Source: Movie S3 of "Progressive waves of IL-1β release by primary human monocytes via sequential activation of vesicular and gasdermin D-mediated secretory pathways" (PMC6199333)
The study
The authors take monocytes from human blood, stimulate them through one Toll-like receptor (LPS, TLR4) or three at once (LPS + R848 + zymosan, "LRZ"), and ask how the cells release the cytokine IL-1β and what happens to the cells.

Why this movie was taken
It is the unstimulated condition, healthy-donor monocytes in medium alone, filmed for comparison with LRZ (Movie S1) and LPS (Movie S2). Blood mononuclear cells were plated on glass coverslips for 30 min, washed and kept at 37 °C. Single panel, greyscale, apparently transmitted light, with no fluorescent marker described; 63×/1.4 lens. The paper states one image every 3 min for up to 6 h; the file has 41 frames and no printed clock, so the exact span is unsure. The white bar is probably 5 µm, as in the matching figure. The frames carry no treatment label; the condition comes from the text and file order.

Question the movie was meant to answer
What do the shape and surface of monocytes do over time without added stimulus?

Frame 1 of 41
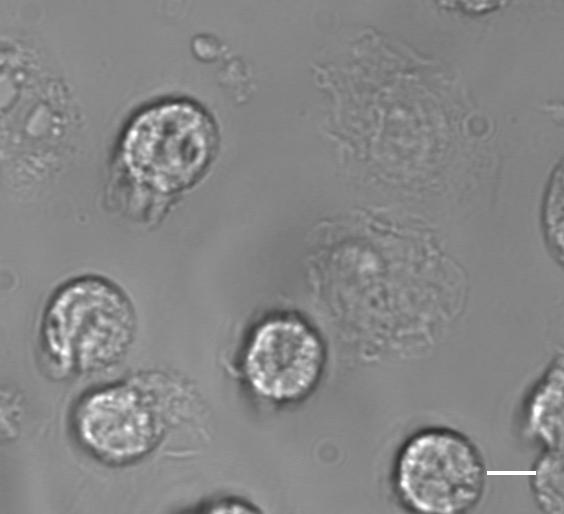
These are human blood monocytes, probably with a few leftover lymphocytes and platelets, because the preparation was sorted only by adhesion to glass. Monocytes patrol the blood and sense microbes through Toll-like receptors. In other work, TLR signalling through NF-κB makes them produce pro-IL-1β, which has no secretion signal. Caspase-1 usually cleaves it, and it leaves through gasdermin D pores, in vesicles or when the cell bursts, so release can leave marks on cell shape and membrane. This movie tests what shape and surface do without an added ligand, although glass contact is itself a mild stimulus through integrins.

At the start the cells are in mixed states of adhesion. Several remain compact and round, about 8–10 µm across if the bar is 5 µm, with a strongly refracting edge and granular cytoplasm. One of them shows a curved internal band that may be an indented nucleus. Two have pushed a thin, folded veil out from one side, which looks like an actin-driven lamella or ruffle. Two others lie very flat and faint, about 15–18 µm across with ragged margins, and a third flat, granular cell with two smooth compartments is cut off at the upper-left edge. These are either well-spread monocytes or cells that have already lysed. A single frame cannot separate the two, but continued ruffling would argue for living cells.

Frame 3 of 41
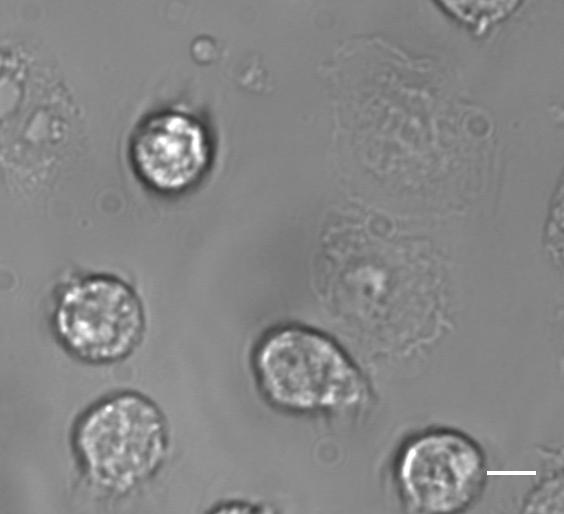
The monocytes are probing their surroundings without settling on a direction: they build and withdraw protrusions within one or two frames, about 6 minutes in all if the stated interval holds. The upper compact cell's veil swings around its lower margin, then disappears as the cell rounds into a smaller, more refractile body. The cell beside the flat pair crumples and raises a thick fold on one side, then becomes a teardrop with its tapered end on the opposite side. The lower-left cell also loses its broad veil and later carries a fine fringe elsewhere. Branched actin, probably driven by Rac and Arp2/3, would push such folds out, and myosin II would help retract them; no stable front forms.

The two flat cells keep their places while their marginal folds rearrange, which favours living, spread cells over lysed remnants. The curved band noted earlier is gone, so it may have been a surface fold rather than a nucleus. No cell visibly swells or bursts.

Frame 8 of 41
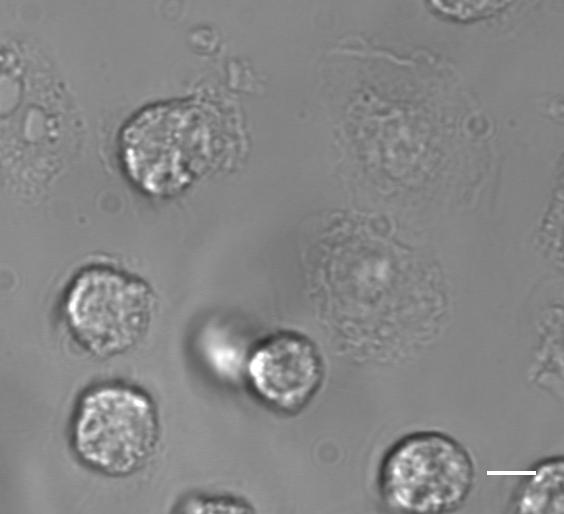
The monocytes keep remodelling their cortex without polarising. The upper cell's rounding proves reversible: it widens again by the next frame and ends with a broad, folded veil toward the small neighbouring bodies, perhaps probing them. The left-hand cell's fringes appear on different sides in successive frames, so protrusive actin is short-lived at any one site; at a stated 3 minutes per frame, individual ruffle cycles are probably undersampled. Another cell touches the lower-left cell for a single frame and is gone by the next, without lasting adhesion.

The central cell changes most. Its in-focus outline shrinks from a teardrop about 12 µm long to a compact body about 8 µm wide, while a blurred, bright bulge grows beside it over the last three frames. Probably part of the cell is rising off the glass as a large protrusion or bleb, but a second cell settling against it could look similar. The remaining body stays granular and sharply bounded, so lysis is not evident.

The flat cells stay spread and intact.

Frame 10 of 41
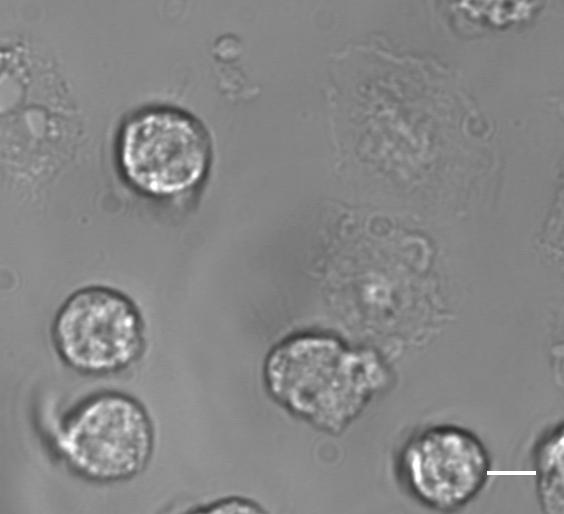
The central monocyte takes back the bulge seen earlier and spreads again. The blurred mass is gone by the next frame, as the cell's in-focus outline widens from about 7–8 to 9 µm. It then reaches about 13 µm, with a granular lobe touching the lower flat cell and a second, pointed corner. Recovery of area as the bulge vanishes favours a retractable protrusion, though a second cell that floated away remains possible. Either way, the cell kept an intact, working cortex, which argues against lysis.

Its neighbours move in opposite phases. The upper cell trades its veil for a blunt lobe, then rounds to about 9 µm, leaving the small bodies outside, so its probing did not end in uptake. The left cell loses its fringe and becomes smooth, while the lower-left cell extends a veil that narrows into a fold, probably rising off the glass. These cells are evidently not synchronised.

The lower flat cell forms a looped marginal fold, perhaps a circular actin ruffle; fluid uptake is not shown.

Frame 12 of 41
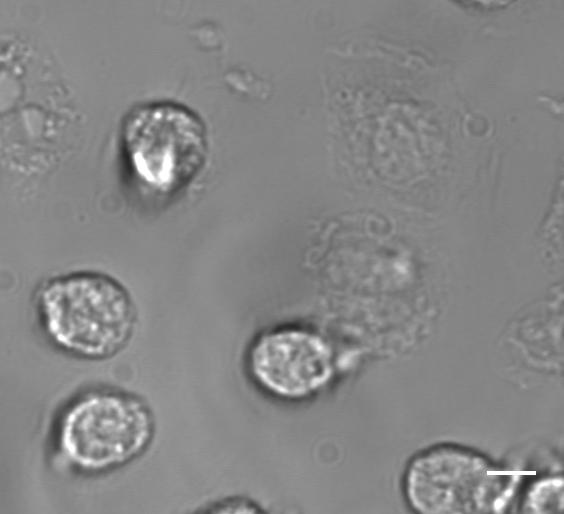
The monocytes keep trading spread area for raised membrane, and the central cell goes through that exchange in two frames. Its granular lobe first becomes a thick, rough mass joined by a waist to a body only about 6 µm across. One frame later the cell is a compact oval about 9 µm long, with a small bright fold toward the lower flat cell. Actin protrusion followed by myosin contraction would explain this. The waist looks like division, but no separate daughter appears, which also strengthens the retractable-protrusion reading of the earlier bulge.

The upper cell contracts, then throws up a bright V-shaped fold; the small bodies stay outside it. The lower-right cell widens and meets its neighbour, with a bright fold between them.

The lower flat cell loses its looped fold within one frame and forms scrolled folds on the opposite margin, while another flat, ragged cell extends in from the field's edge. Such turnover needs energy, so these flat cells are almost certainly alive. No cell balloons or bursts.

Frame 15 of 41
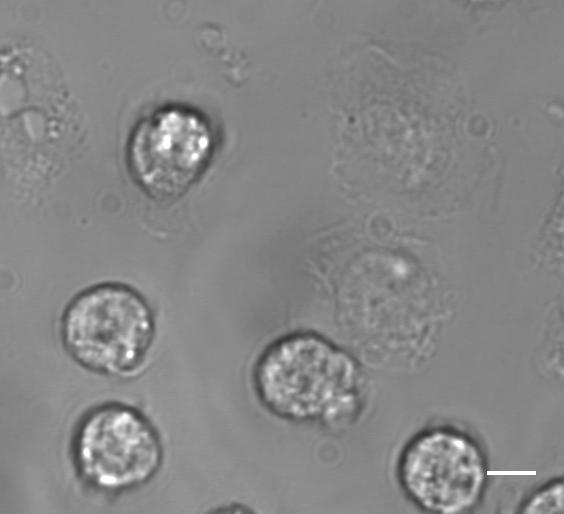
The monocytes go on exchanging protrusions, and the upper cell now shows the first hint of sustained spreading. It rounds, raises a tall lobe that makes it heart-shaped, then pulls that membrane in, leaving bright lumps over a body about 9 µm long. Meanwhile a very thin skirt with a curved edge appears on the side opposite the lobe and stays for two frames, probably a lamella adhering to glass.

The left cell shifts about 2.5 µm toward the lower-left cell as its protrusions switch from the rear to the leading side, so ruffling can briefly produce movement. The lower-right cell detaches from its neighbour, retracts a ragged fringe and rounds. The central cell widens again and forms a rough lobe beside the lower flat cell, whose folds keep turning over.

One exception is the flat cell at the upper-left edge: its two smooth internal compartments, perhaps vacuoles, and its outline barely change. It could be quiescent or damaged; this view cannot tell.

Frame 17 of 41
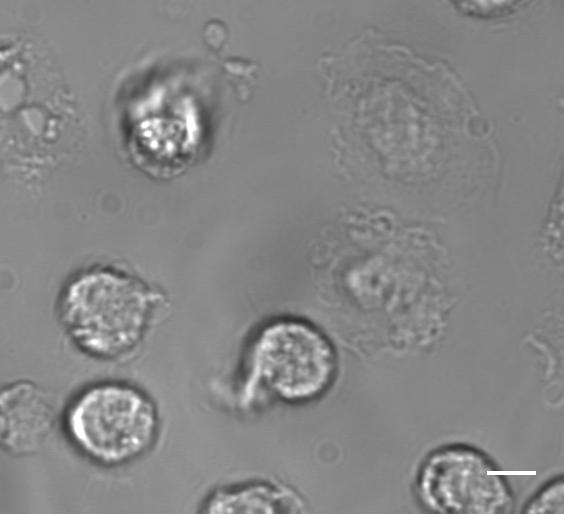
The monocytes are still switching protrusions from side to side, and the upper cell's apparent spreading did not last, so my suggestion of sustained spreading was premature. Its thin skirt is gone by the next frame, and the cell then raises tall folds on the opposite side, toward the small bodies, over a narrow in-focus base.

The central cell withdraws its lobe from the lower flat cell, becomes angular with a faint fringe, then rounds to about 8 µm with a long, straight fold on its far side. Such reversals suggest that local actin activity does not stabilise into one front. The left cell likewise backs away by roughly 1.5 µm, undoing much of its earlier advance, while the lower-left cell moves about 2.5 µm toward it.

The flat cells rework their scalloped margins. The upper-left one keeps both compartments, but new short folds at its margins weaken the case for a dead remnant. A pale, granular cell appears beside the lower-left cell within one frame. No cell visibly ruptures.

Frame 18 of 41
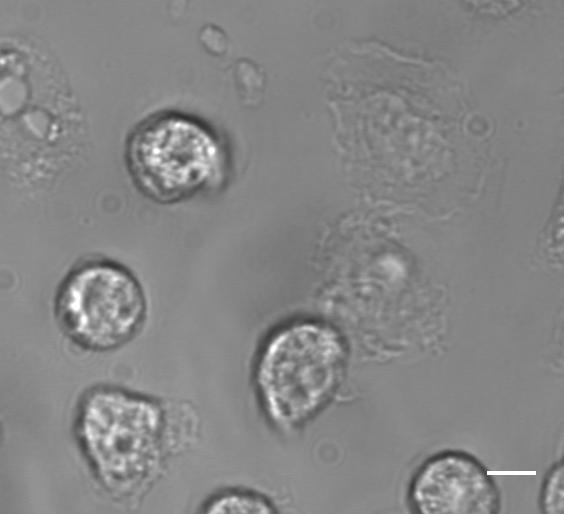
The round monocytes swap roles again: those that were ruffling pull in, while a compact one spreads, so each cell appears to control its own cortex. The upper cell draws its tall folds down into a broad body about 10 µm across, leaving only a blurred remnant on one flank, and the small bodies again stay outside. The left cell loses its side lobe and becomes smooth and round.

The lower-left cell does the reverse, turning from a disc into an angular body with a thin, granular lamella about 4 µm wide, probably adhering to the glass. The pale cell beside it has left the field, so that contact was also brief. The central cell loses its straight fold and stretches to a teardrop about 12 µm long, its broad end against the lower flat cell.

That flat cell trades its looped folds for finer ones, and a smooth bright spot stands out again near its middle. A similar spot has come and gone in this cell since the first frame, so it is a recurring feature, possibly a vacuole or a thickening, rather than something newly formed. The upper-left cell keeps both compartments. No rupture is visible.

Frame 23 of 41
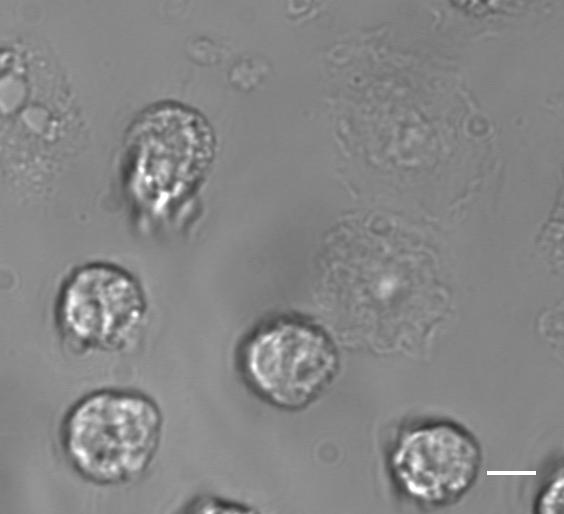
The round monocytes keep returning to a compact state between brief bursts of protrusion. The lower-left cell loses its granular lamella within one frame and raises a fold on the opposite side, then stays smooth and round while widening from about 8 to 10 µm; that lamella evidently did not anchor a new front. The upper cell throws out a thin lobe, is round again one frame later, and ends with upright folds on the side toward the left cell. The central cell rounds, stretches into a tail with a small fold, then rounds again. Myosin II contraction probably overcomes weak glass adhesion each time.

The lower-right cell moves about 4 µm into the field and briefly touches its neighbour, but this mostly takes it back to where it lay earlier in the movie, before it slid toward the field's edge. Its body wanders without making net progress, as expected if no front is stabilised. The lower flat cell's bright spot shifts and briefly elongates, favouring a mobile vacuole or raised membrane over a fixed structure.

The small bodies change from smooth ovals to lobed, crinkled shapes, consistent with active platelets. No cell visibly ruptures.

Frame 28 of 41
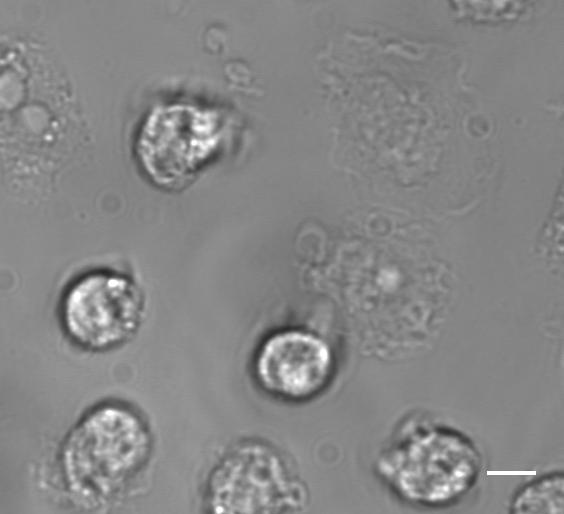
The monocytes keep alternating between spreading and rounding, but the upper cell now favours one side for longer. It draws its upright folds into a round body, then sends a narrow process toward the upper flat cell, followed on the same side by a granular lamella and a raised veil. Three frames of same-side protrusion suggest brief local actin persistence, though the body barely advances.

The left cell throws out fringes at opposite corners, then is round again one frame later. The lower-left cell stays round longer before spreading a ragged lamella. The central cell resorbs another side lobe and contracts from about 10 to 8 µm, becoming more refractile, probably as myosin tension rounds it up from the glass.

A cell at the lower edge spreads and moves its edge about 6 µm into the field, mostly over the last three frames. The lower flat cell pushes out a new marginal loop; its bright spot persists as a long-lived structure. The upper-left cell's compartments also remain. No cell visibly bursts.

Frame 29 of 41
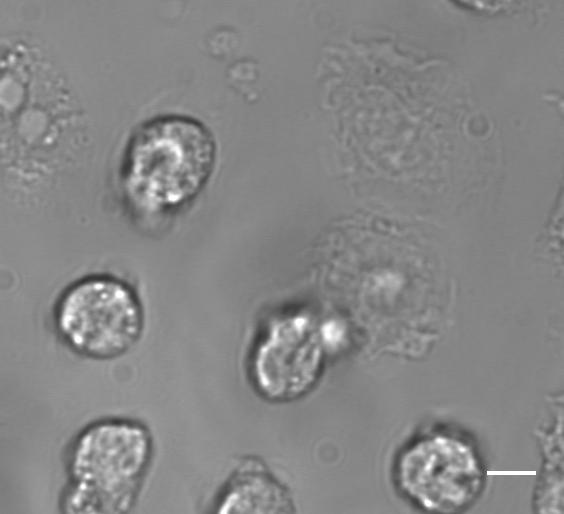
The upper monocyte reverses its protrusive side, ending the brief persistence noted last time. It pulls in the veil facing the upper flat cell, rounds to about 9-10 µm, raises a blurred fold on the opposite flank and shifts about 2 µm that way. Its actin bias was evidently not locked into a stable front.

The central cell deforms from a disc into an oval and raises a bright, out-of-focus knob, about 2-3 µm wide, beside the lower flat cell. This is probably a bleb or upright fold, since the body stays sharply bounded. The lower-left cell swaps its ragged lamella for a waisted shape with a granular lobe, though an overlapping second cell could look similar. The left and lower-right cells round up, and the bottom-edge cell narrows and withdraws about 2 µm.

At the right edge, a compact margin gives way to a pale, ragged sheet reaching roughly 8 µm farther along the edge. Rapid spreading is likeliest, but the cell is cut off, so replacement or lysis cannot be excluded.

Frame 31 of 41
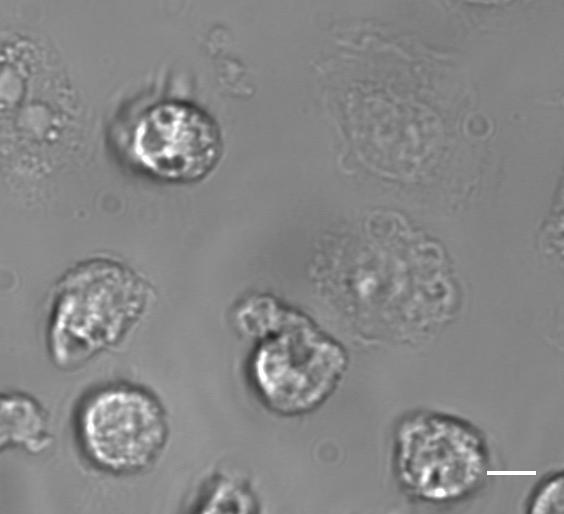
The monocytes keep trading raised membrane for spread area. The central cell takes back its knob by the next frame as it flattens to about 11 µm wide, then contracts to about 9 µm with a granular lobe on a different side. This supports a bleb or fold rather than membrane loss.

The upper cell gathers tall folds on the flank toward the left cell, which then move round to the side facing the upper-left flat cell, with only faint ones rising toward the small bodies. Dark round spots appear in its refractile body, perhaps vacuoles or out-of-focus surface pits. The left cell goes from round to angular to a flattened, tapered shape about 11 µm long, while the lower-left cell becomes smooth and round. A ragged body now lies apart from it, so the earlier lobe may have belonged to a second cell.

The lower flat cell builds several looped folds along one margin, probably circular actin ruffles. At the lower right edge, a ragged sheet gives way to a compact, refractile margin within one frame, favouring reversible spreading over lysis, though replacement is possible.

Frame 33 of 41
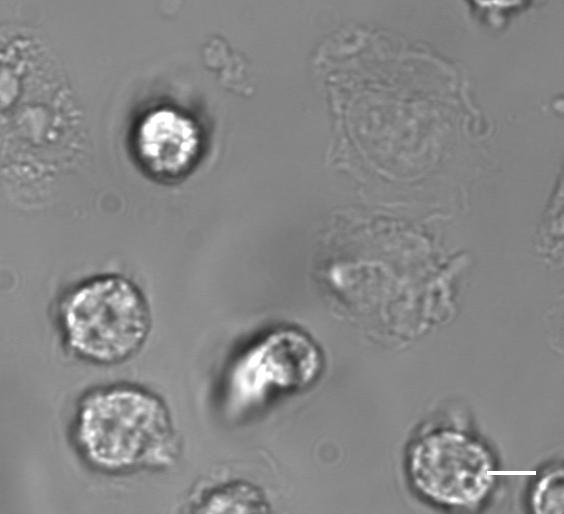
The monocytes keep cycling, and the upper and central cells now both lift off the glass. The upper cell gathers its folds on the side facing the upper-left flat cell, then contracts to a strongly refractile body about 8 µm wide. Its dark spots mostly vanish, so out-of-focus surface pits now seem likelier than stable vacuoles. The central cell resorbs its granular lobe within one frame, then raises a thick, blurred protrusion away from the lower flat cell. Its in-focus base is only about 6 µm wide, resembling its earlier reversible bulge.

The left cell extends a short, narrow tail that touches the lower-left cell for one frame, then rounds up and separates. The lower-left cell later forms a lobe away from that contact.

The lower flat cell's loops disappear within one frame. Its bright spot shifts about 3 µm to the end of a curved ridge, favouring raised membrane over a vacuole. One compartment in the upper-left cell becomes angular, so it is deformable. No cell visibly bursts.

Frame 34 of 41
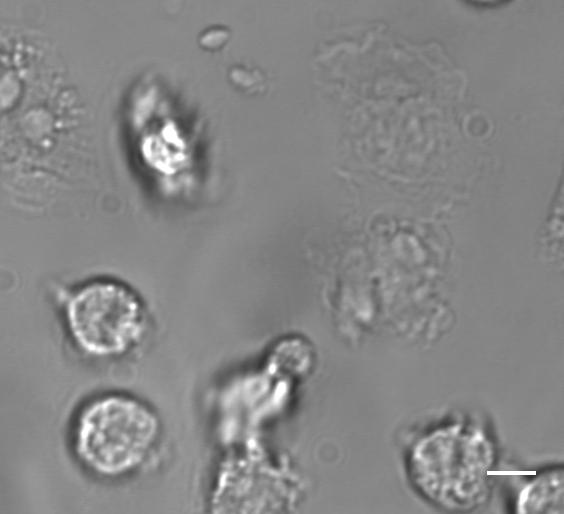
The central monocyte pushes its reversible bulge further than before, and it now meets the bottom-edge cell. Its in-focus base shrinks from about 6 to 4-5 µm while the blurred protrusion grows into a folded mass about 8 µm long. The bottom-edge cell advances about 4 µm with a spiky, granular margin, so both cells close the gap. Overlap at different heights could mimic true contact, and the narrow waist could also mean two cells; the next frames should show whether the mass is taken back.

The upper cell goes from a tight ball to a spindle about 13 µm long, with folds at both ends, so compaction again did not precede death. Actin is probably protruding at two sites at once. The lower-left cell resorbs its lobe and rounds.

The lower flat cell replaces its curved ridge with rounded folds, and its bright spot shifts about 4 µm, again favouring raised membrane. The small bodies separate into smoother ovals, so their crinkling is reversible too. No cell visibly bursts.

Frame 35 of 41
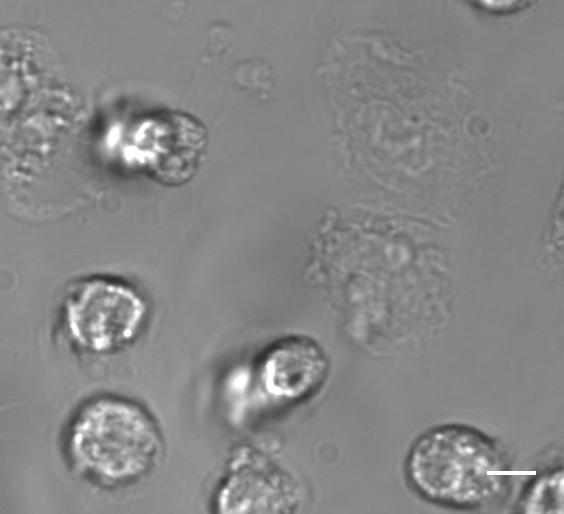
The central monocyte starts taking back its bulge, as the one-cell reading predicted. Its in-focus base widens from about 5 to 6–7 µm while the blurred mass shrinks to a remnant on the same flank, and a gap reopens toward the bottom-edge cell, so that meeting did not become lasting adhesion. The bottom-edge cell trades its spiky margin for a small granular lobe.

The upper cell gives up its two-ended spindle within one frame. It sets a lobed, granular part about 7 µm across into focus and piles bright folds against the upper-left flat cell, so its protrusive axis has turned by roughly a right angle, probably as actin assembly shifts to new cortical sites.

That flat cell, the most stable in the field so far, changes abruptly. Its fine radial folds give way to coarse, bright granules across the body that partly hide its two compartments, while a thin, smooth-edged skirt spreads beyond them. This could be vigorous ruffling, or the first sign that the cell body is contracting and blebbing; one frame cannot separate these. The lower flat cell swaps its loops for scalloped folds on another margin, and the small bodies turn pale and crinkled again. No rupture is visible.

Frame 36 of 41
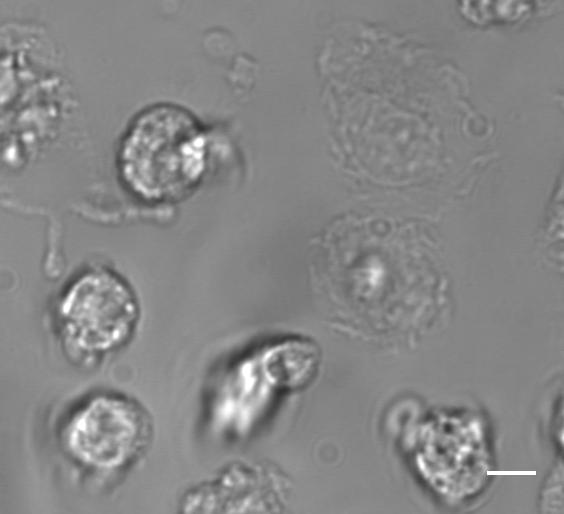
The upper-left flat cell, stable for most of the movie, now appears to be breaking down. Its granular body draws back about 3 µm from its lower margin and condenses into coarse, refractile blobs, with one bright bulge at its edge that looks like a bleb. The thin skirt of the last frame is gone, and beaded processes lie along its former edge. One runs about 10 µm beneath the upper cell; another, about 7 µm long, ends in a knob beside the left cell. Retraction fibres could lie along the old edge, but the second process reaches beyond it, so new protrusion is likelier. Dying monocytes in other work push out beaded strings, called beaded apoptopodia, in a rapid burst (PMC4490561). Apoptosis of this cell is therefore a good guess, though it is cut off by the field's edge.

The central monocyte pushes its bulge out again, so its retraction was only a pause. Its in-focus base narrows to about 5 µm while the raised mass regrows to roughly 9 µm, although a second, overlapping cell is again harder to exclude.

The upper cell drops its folds against the flat cell, rounds to 9–10 µm and raises a veil on the opposite flank. The lower-right cell becomes angular and throws up a curled loop, probably a ruffle. The lower flat cell's bright spot moves centrally. No cell visibly bursts.

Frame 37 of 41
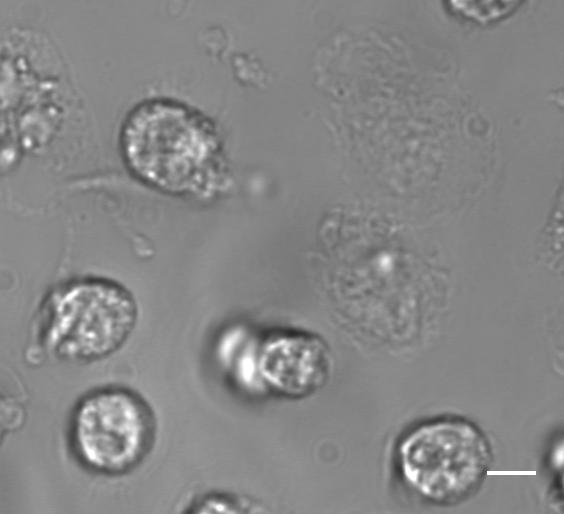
The central monocyte takes back its bulge a second time. Its in-focus base widens from about 5 to 6.5–7 µm, while the raised mass shortens to two bright folds on the same flank. Myosin contraction probably draws this membrane in after each outgrowth; matched growth and shrinkage favour one cell, although an overlapping neighbour still cannot be excluded.

The upper-left flat cell does not recover. Its body stays condensed into coarse, bright granules inside a very faint, smooth-edged skirt. Its beaded processes have changed position within one frame: a streak runs from near its margin beneath the upper cell, and a knobbed thread lies between the upper and left cells. An out-of-focus round body, about 2 µm wide, has appeared just beyond the upper cell's far side, in line with the streak, and could be the swollen tip of the same process. The strings therefore seem to sweep and lengthen rather than attach.

The upper cell converts its veil into a granular lobe on the same flank. The lower-left and lower-right cells round up, the latter losing its curled loop, and the bottom-edge cell withdraws about 3 µm. The left cell raises a fold on its outer flank. No cell visibly ruptures.

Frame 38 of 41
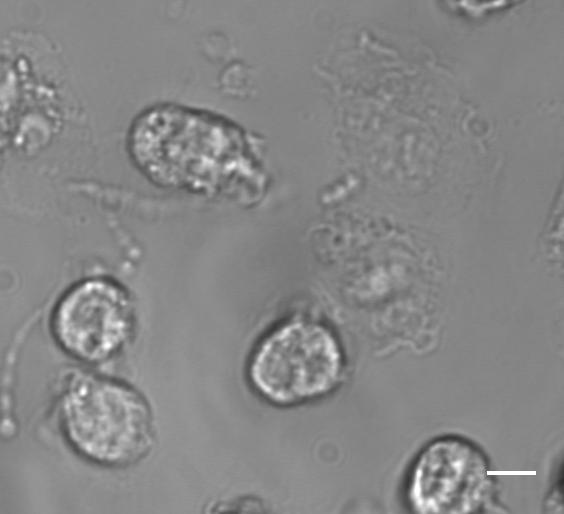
The central monocyte completes the retraction: its raised folds vanish as the in-focus body widens from about 7 to 9.5 µm, leaving only a faint fringe toward the lower flat cell. Recovery of area with no second cell left behind strongly favours one cell's reversible bulge, probably drawn back by myosin, though a neighbour could have floated off.

The upper cell extends the granular lobe of the last frame and stretches to about 14 µm. Its front gains roughly 4 µm while its rear follows by only 1 µm, so protrusion outpaces retraction. The lower-left cell flattens, becoming less refractile, and touches the left cell, which has drawn in its outer fold.

The beaded strings persist and reach farther. A rod of a few beads, about 4 µm long, now lies between the upper cell and the flat pair, beyond where the round body was; it may be the string's tip, or a piece already cut off. A new knobbed thread, about 13 µm long, runs past the left cell, its origin unclear. The upper-left flat cell stays condensed, and its lower compartment is now a round body with a bright, crescent-shaped rim, perhaps a rearranged vacuole or nucleus. The lower flat cell's bright spot spreads into a diffuse patch, again suggesting folded membrane. No cell visibly ruptures.

